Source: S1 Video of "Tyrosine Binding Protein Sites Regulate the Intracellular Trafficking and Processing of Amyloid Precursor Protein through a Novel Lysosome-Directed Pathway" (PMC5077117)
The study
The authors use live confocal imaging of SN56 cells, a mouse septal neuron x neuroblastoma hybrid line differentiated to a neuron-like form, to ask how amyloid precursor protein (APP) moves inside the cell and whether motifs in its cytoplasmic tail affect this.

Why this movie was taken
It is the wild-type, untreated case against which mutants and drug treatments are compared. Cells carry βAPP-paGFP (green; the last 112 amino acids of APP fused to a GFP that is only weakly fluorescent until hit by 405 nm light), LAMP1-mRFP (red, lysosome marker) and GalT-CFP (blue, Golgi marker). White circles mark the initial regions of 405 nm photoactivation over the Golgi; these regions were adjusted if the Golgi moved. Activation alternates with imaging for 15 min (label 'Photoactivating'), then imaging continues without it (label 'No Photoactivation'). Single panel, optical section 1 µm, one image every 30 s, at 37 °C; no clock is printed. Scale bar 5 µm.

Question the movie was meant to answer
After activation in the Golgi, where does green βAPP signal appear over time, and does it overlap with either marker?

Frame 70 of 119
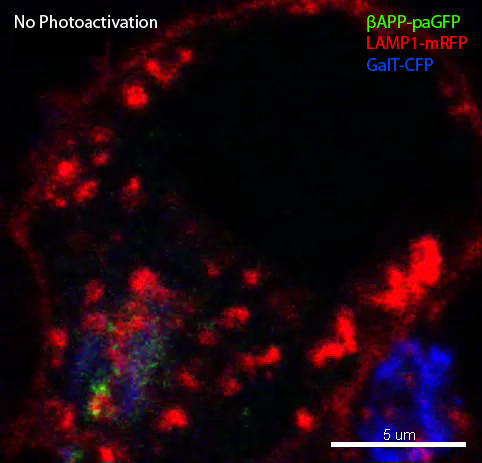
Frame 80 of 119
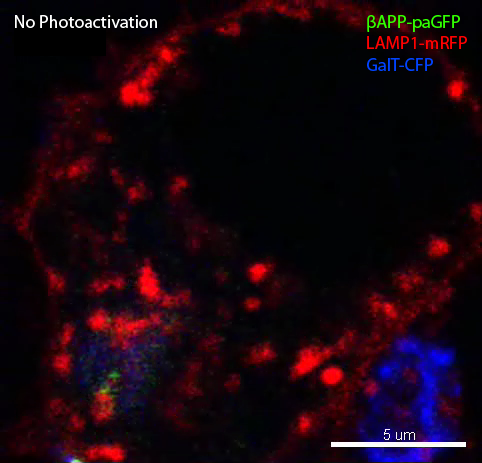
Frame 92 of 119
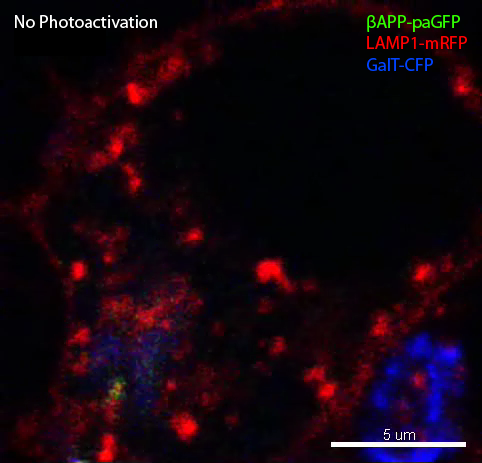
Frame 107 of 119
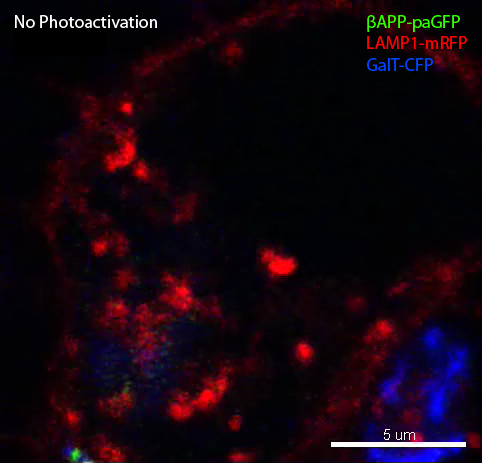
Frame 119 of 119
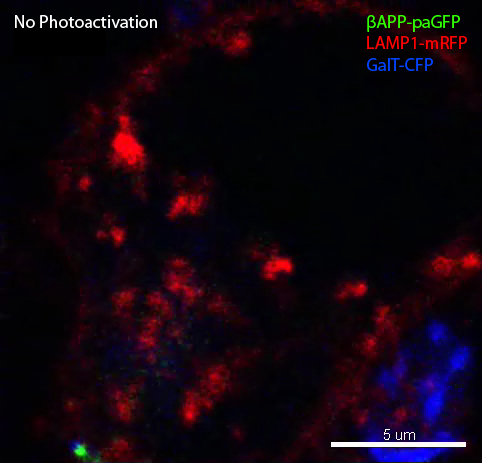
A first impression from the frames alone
An outlying GalT patch keeps a bright βAPP spot, which brightens after the main Golgi has emptied. The patch enters view at about 33.5 min carrying GalT and βAPP. By 59 min its βAPP spot is the brightest in the field, while βAPP in the main ribbon is nearly gone. The late brightening happens without new activation and without a matching rise in GalT. Uniform imaging bleach therefore cannot explain the loss elsewhere. Possible explanations are a Golgi fragment with slow export, a trans-Golgi or endosomal site that gathers βAPP, or a βAPP pool away from the secretases. Drift into the section or broad-spectrum autofluorescence would look similar. The patch lay outside the visible activation spots, so how it acquired βAPP is also unexplained.

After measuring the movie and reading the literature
Late green spot probably drifted into view
In one cell, a small green and blue spot at the lower edge becomes the brightest green object while the Golgi fades, but both colours appear together and it comes and goes twice, so it most likely moved into view; whether it is a piece of Golgi or stray material cannot be told.

This is one object in one cell, and the deciding tests (z-stack, uncropped field, untransfected control) cannot be run on this file.

The first reader saw something real. From frame 68 a small green and blue spot lies below the Golgi at the image edge. By the end it holds about half of the remaining green, while the Golgi has faded.

The description needs two corrections. The spot brightened twice: it was at display saturation at frames 73-74, sat on the bottom edge, almost vanished at frames 93-97, then returned and brightened again. And blue is not flat. The blue channel is displaced from green across this movie's Golgi, and the patch has a similar offset. After correction blue rises with green in both episodes: r=0.92 in 23 in-view frames, 0.91 in the 13 without clipped pixels, while a control disc beside it gives -0.53.

Some measurements go the other way. At frames 106-119 the coupling drops to 0.35, green keeps rising with time (0.85) and blue hardly does (0.28); frame-to-frame changes correlate only 0.26. The end of the rise is therefore mostly green, which simple entry into the section does not predict. Nuclear area gave no sign of whole-cell focus drift.

On balance I favour movement of the object into the section and in and out of the frame (about 75%), because it fades in within the frame in both colours, leaves, and returns. This is inference.

Identity is open. Activated βAPP spots in this cell give little blue in 14 of 14 measurements, so the patch's blue is either true GalT-CFP or broad emission. Red signal is lower to its left than to its right in 24 of 24 frames, which puts it near the cell margin, but at frames 68-75 some membrane signal also lies to its left. The DCP-LA movie has a bright green object outside the cell from frame 1, drifting at the image edge. That shows such objects occur (1 of 5 other movies), but it is less blue than this patch. I give foreign material about 45%, a Golgi fragment of this cell about 30%, a neighbour's material about 10%.

None of 5 other movies shows a late-brightening outlying Golgi fragment in the frames sampled. The paper's photoactivation figures (1, 5-8) stop at 15 minutes, and the passages read do not mention the spot. The lab's 2014 paper already reports loss of signal in the chase with a bleaching control.

The spot cannot serve as an internal control against bleaching, because position and focus are not controlled. A slow-export or accumulating pool is not excluded, at about 7%.

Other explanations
Golgi fragment of this cell carrying GalT and βAPP, drifting into focus (about 30%). For: blue is too strong for paGFP bleed-through; one S711E spot with G 126 and B 87 shows that βAPP plus GalT gives such a colour; membrane red on its left at frames 68-75. Against: outside the visible initial spots; how it was activated is unexplained.
Neighbouring cell's material (about 10%). For: marginal position. Against: the visible neighbour has green 3-5 throughout.
True late accumulation or slow export (about 7%, overlaps the fragment case). For: green rises with time (r=0.85) while blue hardly does (0.28) at frames 106-119. Against: it was already saturated at frames 73-74, and position and focus are uncontrolled.
Pure entry across the bottom edge: explains frames 75-97, not the in-frame fade-in nor the rise at fixed y.
GFP bleed-through as all of the blue: the filter bands overlap, but 14 of 14 activated spots in this cell give too little blue.
Noise or compression: rejected; it persists about 50 frames.

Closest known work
PMC4237969 (opened, passages), nearest: same lab, cell line and pulse-chase. Most activated APP disappears in the chase; lysosomal clearance is first order and faster than EGFP bleaching; Golgi clearance could not be quantified in one experiment because GalT-CFP bleached. Same: the emptying. Different: no outlying spot in what I read.
PMC8205063 (opened, passages): APP-GFP resides in most GalT-positive Golgi outposts in Drosophila dendrites. Same: APP with GalT away from the main Golgi. Different: no photoactivation or retention kinetics.
PMC9352552 (opened, passages): AP-1 loss or Y682A delays APP Golgi export.
PMC10002639, PMC8973892 (abstracts only): autofluorescent granules confound imaging in microglia.
Left as new: nothing that one uncontrolled edge object can support.

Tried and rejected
(a) Edge entry alone: rejected. (b) Blue as pure crosstalk: rejected with 14 activated spots as control. (c) Two separate neighbouring objects: disfavoured, as the main Golgi shows a similar offset; offsets elsewhere vary and are unreliable where correlation is low. (d) Nuclear area as a focus proxy: 62,000-84,000 px, no clear trend, so whole-cell focus drift is not shown. (e) Neighbour's blue rise: mixed with movement; its small-box RGB is nearly constant, so not used. (f) Automated frame-1 blob search: mostly text labels; only S3 and S7 blobs are objects. (g) G-B coupling: holds unclipped (0.91) and detrended (0.76), fails for frame-to-frame changes (0.26) and is weak late (0.35). (h) S7 debris as a colour match: failed, it is less blue.

